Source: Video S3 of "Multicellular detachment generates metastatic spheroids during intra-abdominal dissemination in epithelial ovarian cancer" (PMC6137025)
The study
The authors grow human epithelial ovarian cancer cell lines as free-floating 3D organoids, film them live to see how cells behave at the organoid surface, and use mouse models to study spread within the abdomen.

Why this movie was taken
It belongs to a set that combines live imaging of organoids with a reporter of cell death. The cells are OV90, a human ovarian cancer line. Organoids were made in hanging drops for 24 h, then moved to non-adhesive (polyhema-coated) chambers in growth medium with 20% methocel, without embedding in extracellular matrix. Grey is the transmitted-light DIC image; red is CellEvent Red dye (2 µM), a fluorescent marker for active caspases 3 and 7, which indicates apoptosis. Single panel, confocal microscope, 20x objective, 37 °C, 5% CO2. The general method gives one image every 10 min for 15–22 h; the interval and duration of this short clip are not stated separately. No scale bar or clock is printed.

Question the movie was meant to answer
Do cells at the organoid surface leave it, in what form, and does caspase activity change in them, where and when?

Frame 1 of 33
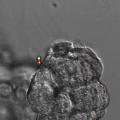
The OV90 cells form a cohesive, free-floating organoid held together by cell-cell contacts, with no supplied matrix for the surface cells to grip. Ovarian cancers commonly spread by releasing single cells or clusters into peritoneal fluid, where losing attachment can trigger anoikis, a caspase-driven death. A surface cell could therefore leave alive, leave already dying, or activate caspases only after release. The CellEvent dye helps separate these: caspase-3/7 cleaves its DEVD peptide, freeing the dye to bind DNA and fluoresce, so an apoptotic cell should light up mainly over its nucleus.

At the start, the organoid is largely intact and caspase-quiet. It bulges outward in large, smooth lobes, each probably several compacted cells, since the lobes are several times wider than the single surface body described next. On the uppermost lobe rises a low, flat-topped cap about the size of one cell, still mostly sunk within the lobe's outline; it could be a protruding cell edge, a bleb or a cell beginning to extrude. Next to it a faint, striped fringe stands off the surface, too poorly resolved to name. The strong caspase signal is confined to a compact body much smaller than a cell, lodged in the cleft between two lobes, probably an apoptotic fragment from an earlier death. Traces on the far flank and below are too faint to call activation. No whole cell is visibly leaving yet.

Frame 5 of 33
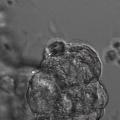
The organoid surface is remodelling without any sign of caspase activation in the attached cells. The cap on the uppermost lobe changes from a low, flat-topped ledge into a rounder, more sharply bounded knob, as if cortical tension were pulling it in. About three quarters of its depth is still sunk within the lobe's outline. This fits an early extruding cell somewhat better than a passing protrusion, though a large bleb remains possible. Beside it, a thin-walled, clear bulge about the width of a cell appears and then fades, either a true bleb, where membrane lifts off the actin cortex and is later retracted, or a transparent protrusion leaving focus.

The caspase-positive fragment shifts slightly out of the cleft, dims and disappears. Since cleaved dye should stay bound to DNA, it most likely drifted off or left focus. The faint flank traces vanish too, further weakening any case for activation there.

Small rounded bodies, possibly free cells, now appear in the medium beside the organoid without detectable caspase signal. Their release was not seen, so they may come from elsewhere. The large lobes keep their contacts.

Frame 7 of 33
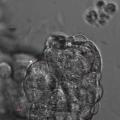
The organoid surface keeps changing shape, but no cell visibly leaves. The cap on the uppermost lobe broadens and flattens again instead of pinching at its base, so its earlier rounding now looks reversible and the case for extrusion is weaker. Beside it, the clear, thin-walled bulge is visible again at the same site and about the same width, which suits one lasting protrusion passing through focus better than a new bleb each time. A bleb, where pressure pushes membrane off the actin cortex without any need for apoptosis, is still possible.

The free bodies turn out to be a loose group of about five that drifts past with its arrangement largely preserved. They probably adhere weakly and are carried by the medium. They show no detectable caspase-3/7 signal, but their origin and viability remain unknown. Though blurred, each is somewhat narrower than the cap, so they could be small or shrunken cells, or large fragments.

A faint caspase signal low on the organoid's far flank moves with the tissue, possibly a dying cell or fragment below focus. The cap and bulge remain caspase-quiet.

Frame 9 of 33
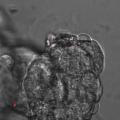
The cells under the cap are still attached but look increasingly disrupted. The cap sinks from a rounded mound into a low, ragged layer along the top of the upper lobe, and small refractile pieces collect at its inner edge. This fits a surface cell flattening or beginning to break up better than one rounding up to leave. A very faint caspase-3/7 signal now edges these pieces and the base of the cap. It could be the first activation at this site, but it appears in only one frame at the limit of detection, so it needs to persist.

The clear bulge beside the cap keeps its thin dome through all three frames. Ordinary blebs retract within a minute or two, so if images are 10 min apart, this is probably a stalled bleb, fluid-swollen membrane or a transparent cell edge, not a quick cycling bleb.

Low on the far flank, the caspase signal sharpens into a small, brighter spot, consistent with a condensed apoptotic fragment, though a focus change could contribute. The free group drifts out of view.

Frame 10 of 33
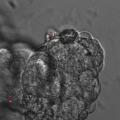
The cap on the upper lobe has pulled together into a compact, sharply bounded, dark knob. About two thirds of it now stands above the neighbouring surface, far more than when it first rounded, so the body is coming out of the lobe's outline as well as changing shape. It is close in width to the rounded cells now outlined on the organoid's outer side, so it could be one whole cell, rounding as its actomyosin cortex contracts and its contacts shrink. It still touches the lobe and the neighbouring clear bulge. Extrusion is therefore possible, though a tilt of the lobe would also raise it, and release has not happened.

Caspase-3/7 signal persists beside the knob, weakly, over the cluster of refractile pieces, while the faint signal along the cap's base is gone. This suggests apoptotic fragments next to a knob with no detectable activation, though whether they came from it is unclear.

The cell outlines also show that the large lobes contain several cells each, though a focus shift or rotation may have exposed them. The clear bulge persists, favouring a stalled bleb or cell edge. The flank spot remains, fainter.

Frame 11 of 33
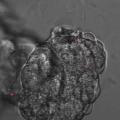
The knob has not been released as a visible free cell. It has lost its compact, rounded form, and a low, ragged cap again lies along the top of the upper lobe. Such repeated rounding and flattening fits contractile shape change in an attached cell, or a dying cell being reshaped, better than steady extrusion. A tilt of the organoid, or detachment between frames leaving remnants behind, remains possible.

Caspase-3/7 signal over the refractile pieces at the cap's inner edge drops below detection, and a trace now lies beneath the cap, toward the clear bulge. Both are so weak that neither the loss nor the new site is secure: the trace could mark early activation at the former knob's base, apoptotic fragments carried there, or nothing. A fainter haze deeper in the lobe is too close to background to call.

The flank spot persists, supporting a dying cell or fragment there. The clear bulge also persists without detectable caspase signal, and the neighbouring lobes stay in contact.

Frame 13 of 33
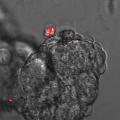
A cell or large cell fragment at the inner end of the cap has become strongly caspase-3/7 positive, the strongest apoptotic signal so far. It lights up where refractile pieces carried a weak signal a few frames ago, then roughly doubles in brightness and becomes more compact as it separates from the rest of the cap. That position and build-up favour activation in place, but an apoptotic body drifting or turning into focus between frames would look similar. It still lies against or very near the lobe, so shedding looks under way but is not proven.

The remaining cap rounds again into a dark knob without clear caspase signal, so neighbours at this site differ: one dying, another apparently contracting without detectable activation. The faint signal beneath the cap briefly extends along the base of the clear bulge, then drops below detection, so sustained activation there is not shown. The bulge itself becomes less distinct, probably by retracting or leaving focus. The flank spot persists.

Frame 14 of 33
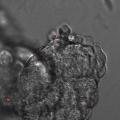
The dark knob now rises from the upper lobe as a nearly spherical, sharply bounded body, joined only at its underside. This is its most extrusion-like shape so far: contacts at the base are probably shrinking while cortical actomyosin rounds the cell. It shows no detectable caspase-3/7 signal, so any extrusion here would be starting without measurable executioner activation. The knob has rounded and relaxed before, however, and has not detached. A small refractile body at its outer base is probably a bleb or cell fragment.

Next to it, the strong caspase signal has collapsed to a faint tint over a pale, rounded body and the material just beneath. Cleaved dye normally stays on DNA, so this is unlikely to mean caspase recovery. The apoptotic body probably moved out of the focal plane or drifted away, though leakage during late membrane rupture is possible. My suggestion that it was being shed therefore remains unproven. The flank spot persists, weaker.

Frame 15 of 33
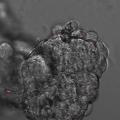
The knob stays attached while losing some of its roundness, so extrusion still has not finished. It leans outward and sits slightly closer to the lobe on a dark, irregular base, its outline more ragged than before. Residual adhesion at the base and uneven cortical contraction could both produce this, though the whole organoid has also shifted and tilted, which changes the view. The knob itself still shows no clear caspase-3/7 signal.

The pale body beside it has lost its tint, leaving only a faint trace near its base, which further weakens the case for shedding of a strongly apoptotic cell. On the knob's outer side, the refractile material is now broader and a weak signal borders it, close to background, possibly early activation or a fragment passing through focus.

Farther out, a clear, thin-walled bulge is distinct again, so its earlier shrinkage probably reflected focus or partial retraction. The flank spot persists and moves with the tissue, supporting a dying cell or fragment lodged there.

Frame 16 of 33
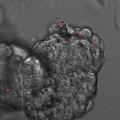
The protruding knob now carries a weak caspase-3/7 signal while still attached. It lies over the knob's tip, about a tenth as bright as the dying body seen at the cap's inner end three frames ago, and the broad, rounded body has become a narrower, ragged stalk leaning inward. An attached cell may be starting apoptosis and shrinking, which would weaken my suggestion of extrusion without executioner activation. At this strength it needs to persist; a fragment settled on the tip, or a rounded part lost between frames to leave an apoptotic remnant, would look similar, though no freed cell is visible.

Along the knob's outer base, the weak signal from the last frame continues as a short patch beneath the clear bulge, making local activation or trapped apoptotic fragments more likely than background. The bulge itself stays unlabelled. A fainter tint over the outer cells needs to persist before I call it activation.

The organoid has shifted and turned, so focus may contribute. Its main lobes remain cohesive and largely caspase-quiet, so death appears concentrated at this disrupted surface patch. The flank spot persists.

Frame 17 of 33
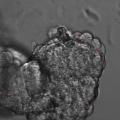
The weak signal on the knob's tip did not last, so apoptosis of the knob itself is not established. The knob sits lower and is again a small, dark-rimmed rounded body, with at most a trace of caspase-3/7 signal near its base. Cleaved dye should stay on DNA, so the tip signal was more likely a small apoptotic fragment, or material that left focus as the organoid moved, than a cell switching caspases off. A pale, unlabelled body still lies against its inner side.

The signal beside the clear bulge is more durable. It stays weak but persists at the bulge's base, and it overlaps a small rounded body between bulge and knob, consistent with a dying cell or apoptotic fragments held there. The faint tint over the outer cells also persists, moving with the tissue and reaching the rim, which makes low-level activation or adhering fragments there more plausible.

The flank spot blurs to a haze, probably leaving focus. The main lobes stay cohesive, and no cell is seen leaving.

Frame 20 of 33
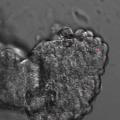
The knob now sits on the lobe instead of in it. It swells into a nearly spherical body standing wholly above the surface, then settles into a lower, paler dome. By the middle of this interval the lobe's own edge can be followed beneath it as a nearly unbroken line, where earlier the cap was sunk within that outline. This is what extrusion should produce as neighbours close under a leaving cell, although a turn of the lobe could also bring a clean edge into view. In other epithelia, extrusion of dying cells can begin or even finish before late apoptotic markers appear (PMC7349681). Release itself is not seen.

Only a weak caspase-3/7 trace touches the knob, in one frame, near the limit of detection, and then it is gone. A fragment passing through focus is likelier than caspases switching on and off. The pale body on its inner side is now blurred and ragged, probably breaking up or drifting out of focus.

The weak signal beside the clear bulge is no longer detectable. Several unlabelled, rounded domes now line that edge, so the bulge may be a protruding surface cell rather than a bleb.

Only the outer-cell signal lasts, growing somewhat stronger just inside the rim, which favours a dying cell or lodged fragment over background.

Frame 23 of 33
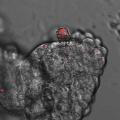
The rounded knob has now become strongly caspase-3/7 positive, the clearest sign so far of apoptosis in a cell at this surface. The order is informative: the cell first sits as a sharply bounded sphere with no detectable label above the lobe's edge, which runs unbroken beneath it; signal then appears, and one frame later has more than doubled and covers most of the body. The cell's outline is about equally sharp in all three frames, so focus alone does not explain the rise, and executioner activation in this cell is the likeliest reading. It happens within two frames, about 20 min if images are 10 min apart. The colour is too coarse to tell whether it begins over the nucleus.

The cell still touches or nearly touches the lobe, so release is not shown. Rounding and displacement from the surface layer before clear activation suggest that lost cell-cell adhesion helped trigger death, as in anoikis, but early apoptotic contraction could look the same.

Weaker signal persists in the outer cells, now as two spots, and a new patch appears along the lobe's inner shoulder, possibly another dying surface cell or adherent fragment. Most of the organoid remains cohesive, without strong signal.

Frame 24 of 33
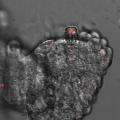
The rounded cell keeps its caspase-3/7 signal while still held at the organoid. The total falls by almost half and seems to sit mainly over the upper part of the cell, above a dark, unlabelled base, but the colour is too coarse to show whether chromatin is compacting. The body is slightly narrower, as expected if apoptotic shrinkage has begun. Persistence of strong signal through a third frame, unlike the earlier brief flashes, strengthens the case for true apoptosis. The cell also moves along with the lobe, shifting a little more than it does, so it probably rocks on some remaining contact; release is still not shown.

The two outer signals persist, moving with the tissue, which favours dying cells or lodged fragments. The inner-shoulder patch persists too, fainter and just beneath an unlabelled rim, so it is probably a cell or fragment inside the edge rather than one about to leave. Faint tint beneath the dying cell is too near background to call. The neighbouring rounded domes stay attached and largely caspase-quiet.

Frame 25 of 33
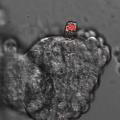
The apoptotic cell is now more intensely caspase-3/7 positive and stands farther out from the lobe. Its total signal more than doubles and again covers most of its compact, rounded body, so the drop in the last frame was not a lasting loss of dye. Its top now lies about a third farther above the lobe's edge than one frame ago, and a wider dark zone, possibly a stretched neck or residual debris, lies between the cell and the lobe, as expected if its last adhesions are failing. The cell still follows the organoid's shift, however, so it is probably tethered and release is not shown.

The outer-cell spots, inner-shoulder patch and flank spot fall below detection together. Cells would not all lose DNA-bound dye at once, so focus or rotation is the likelier cause, and this says nothing about their recovery. Among the outer domes, one large, smooth, rounded cell comes into clear view without caspase signal, showing that bulging and rounding here do not by themselves mean executioner activation.

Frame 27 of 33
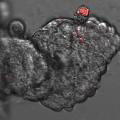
The apoptotic cell stays with the lobe as the whole organoid shifts and turns, so its last contacts can evidently still carry it. Its caspase-3/7 signal weakens for one frame, then returns to its strongest level yet, with a small, weakly labelled piece on its inner side that may be an apoptotic bleb or fragment. The cell is sharply in focus during that dip, so blur does not explain it; part of the label may have turned away or gone unrecorded. Its top remains about as far from the lobe's edge as before, so the outward step of the last interval has not continued into release.

On the neighbouring lobe, a cell now appears as a smooth, sharply bounded sphere touching the surface over a narrow base, without detectable caspase signal. It may be rounding up to leave before executioner activation, but it was already there, blurred, and focus has clearly improved.

Scattered signal newly appears within the lobe's outline beneath the dying cell, perhaps from dying cells or trapped fragments, and needs to persist.

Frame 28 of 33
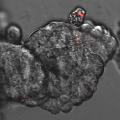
The apoptotic cell is still held at the lobe surface and now looks as if it is breaking down. Its body is taller than wide and coarsely granular, with a knobbly outline. This fits apoptotic blebbing and fragmentation, which in other cells follow when caspase-3 cleaves the kinase ROCK1 and drives the cortex to contract (PMC7349681), though sharper focus or a turn of the cell could also expose the granules. Its caspase-3/7 signal is strong but about half that of the last frame and seems biased to its outer part; the colour is too coarse to assign it to particular pieces. The dark gap beneath it has closed, so it now sits almost directly on the lobe, with its top still about as far out as before.

The sphere on the neighbouring lobe remains unlabelled but becomes taller and straighter-sided, meeting the surface over a broader base. My suggestion that it was rounding up to leave is therefore weaker; it may simply be an attached cell changing shape, or one seen from a new angle as the organoid turns.

The signal within the lobe's outline persists as a smaller cluster, making a dying cell or trapped fragments there more plausible.

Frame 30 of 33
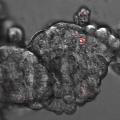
A second caspase-3/7 site holds within the lobe's outline, beneath the protruding dying cell. Its signal has now lasted four frames and brightens to a peak about the size of a nucleus or fragment. The timing argues for caution: it brightens just as the protruding cell loses both its sharp outline and most of its label, so the plane of focus has probably moved toward this site. The site is therefore likely real, a dying cell or fragments held by neighbours or lying on the lobe's near or far face, but when it activated caspases cannot be read.

The protruding apoptotic cell stays attached. Its label holds for one frame and then falls about fivefold while its granules blur by half, which fits defocus better than dye loss.

Along the outer edge, several cells now stand out as rounded domes, mostly unlabelled, and the neighbouring sphere looks rounder again; turning and focus may contribute. Weak new tint low in the lobe is near the detection limit. No release is seen.

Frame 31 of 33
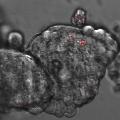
The second caspase-3/7 site is holding within the lobe's outline. Its compact spot and the weaker patch beside it persist and move with the surrounding tissue, as expected if dying cells or their DNA-bearing fragments are still held among neighbours. The weak tint low in the lobe is no longer detectable, so it is not established activation.

The protruding apoptotic cell remains softly focused and regains some label, still only a fraction of its earlier strength. This supports defocus over dye loss in the last frame; the colour is too weak and coarse to say which part of the cell it comes from. Its contact with the lobe looks narrow, but it still follows the organoid's shift, so it is probably tethered.

The neighbouring sphere stays round and caspase-quiet, separated from its lobe by a dark zone that could be a narrow attachment or just out-of-focus space. The outer domes sit closer together, either compacting or seen from a new angle. No cell is seen leaving.

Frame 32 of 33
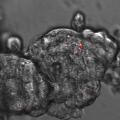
The second caspase-3/7 site remains within the lobe's outline and is at its brightest. The protruding cell is at its blurriest in the same frame, so this peak most likely marks the plane of focus passing through the site rather than fresh activation or condensing chromatin. It fits a dying cell or fragments still held by neighbours, at a different depth from the protruding cell.

The protruding apoptotic cell loses its label altogether and looks slimmer and tapered, drawn to a narrow foot on the lobe. It moves with the organoid, so some contact probably still tethers it. Its granules are smoothed away as well, so defocus explains both the lost label and much of the taper better than caspases switching off; late loss of labelled fragments is possible.

The neighbouring sphere stays rounded, caspase-quiet and in step with its lobe, which favours attachment across the dark zone. Tint elsewhere in the lobe is too weak to read. Still no release is seen.

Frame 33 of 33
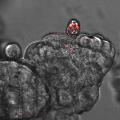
The protruding apoptotic cell is still at the lobe surface as the movie ends, and its caspase-3/7 signal has returned strongly across most of a compact, granular body. Its fine structure sharpens in the same frame, so it was out of focus before, and this argues against the late loss of labelled fragments I allowed for in the last frame. The granules fit a fragmenting, late apoptotic cell. Its narrow foot is no longer evident, so that taper was probably a matter of focus or tilt. The cell again moves with the organoid, so it is probably tethered.

The second site fades from an intense spot to weak patches as the plane of focus moves, again in step with the first cell's return, so the two lie at different depths. The neighbouring sphere and the rounded outer cells show no clear signal, so rounding alone does not predict caspase activation.

Overall, the clearest death here followed rounding and displacement from the surface layer, and began before any visible release. Whether weakened adhesion caused it, as in anoikis, remains unproven, and no cell was seen leaving.

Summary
OV90 cells hold the organoid together through cell-cell contacts, with no supplied matrix to grip. Imaging intervals are not stated; times below assume 10 min per frame. At the start, the organoid is cohesive and caspase-quiet apart from a probable apoptotic fragment in a cleft. Over frames 1–20 (about 3 h), a cap on the upper lobe rounds and flattens repeatedly, probably through cortical contraction, and gradually comes out of the surface: mostly sunk within the lobe's outline at frame 5, about two thirds above it at frame 10, and wholly above it by frames 14–22, with the lobe's edge running beneath. A strong caspase-3/7 signal beside it in frames 12–13 (about 2 h) does not last.

The clearest death comes later: the rounded body, without clear label, becomes strongly caspase-positive over frames 22–23 (about 3.5 h). It steps farther out by frame 25, turns granular, and is still at the lobe surface at frame 33 (about 5.3 h). Its label drops in frames 30–32 as its outline blurs, and returns when it sharpens. Tilt and focus leave some doubt that it is the original cap. From frame 27, a second signal lies within the lobe's outline. Most cells stay attached without strong signal.

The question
The movie answers this partly. It shows one cell apparently extruding but not its final release: the cell is at or very near the surface to the end, probably tethered. A loose group of small bodies without detectable signal drifts past around frames 5–8, but its origin is unknown, so it does not show release as clusters.

Caspase activity does change at the surface. One cell first rounds and leaves the surface layer, then gains strong signal within two frames (21–23) while equally in focus, before any visible release. Another rounded body beside the neighbouring lobe stays without detectable signal through frames 27–33. Activation can therefore precede release, but the movie cannot show whether cells leave alive or whether lost adhesion caused death. Faint signals and the position of label within a cell are beyond what this file's coarse colour can show.

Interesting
First, rounding and caspase activation are uncoupled. The neighbouring sphere and several outer domes round without clear signal (frames 17–33), perhaps as viable cells loosening contacts or entering mitosis. Moderately sure; z-stacks with histone and E-cadherin reporters, followed until release or division, would tell.

Second, the dying cell stays at the surface for about ten frames, following the organoid's shifts. Residual junctions may retain it, or viscous methocel may slow its departure. A companion clip of OV90 cells without the dye shows what completed release looks like: a cell elongates, pulls out on a thin tether and separates. Fairly sure the dying cell persists, unsure it is tethered; compare junction-labelled cells with and without caspase inhibition, varying methocel and applying gentle flow.

Third, a second caspase site lies within the lobe's outline beneath the first (frames 27–33). It peaks when the first cell is blurred and fades when that cell is sharp, so the two lie at different depths and its brightening does not date its activation. Death may cluster through shared damage or weakened contacts, or fragments may lodge there. Low confidence; 3D tracking of nuclei and caspase signal, tested against random placement, plus ablation of single surface cells, would help.

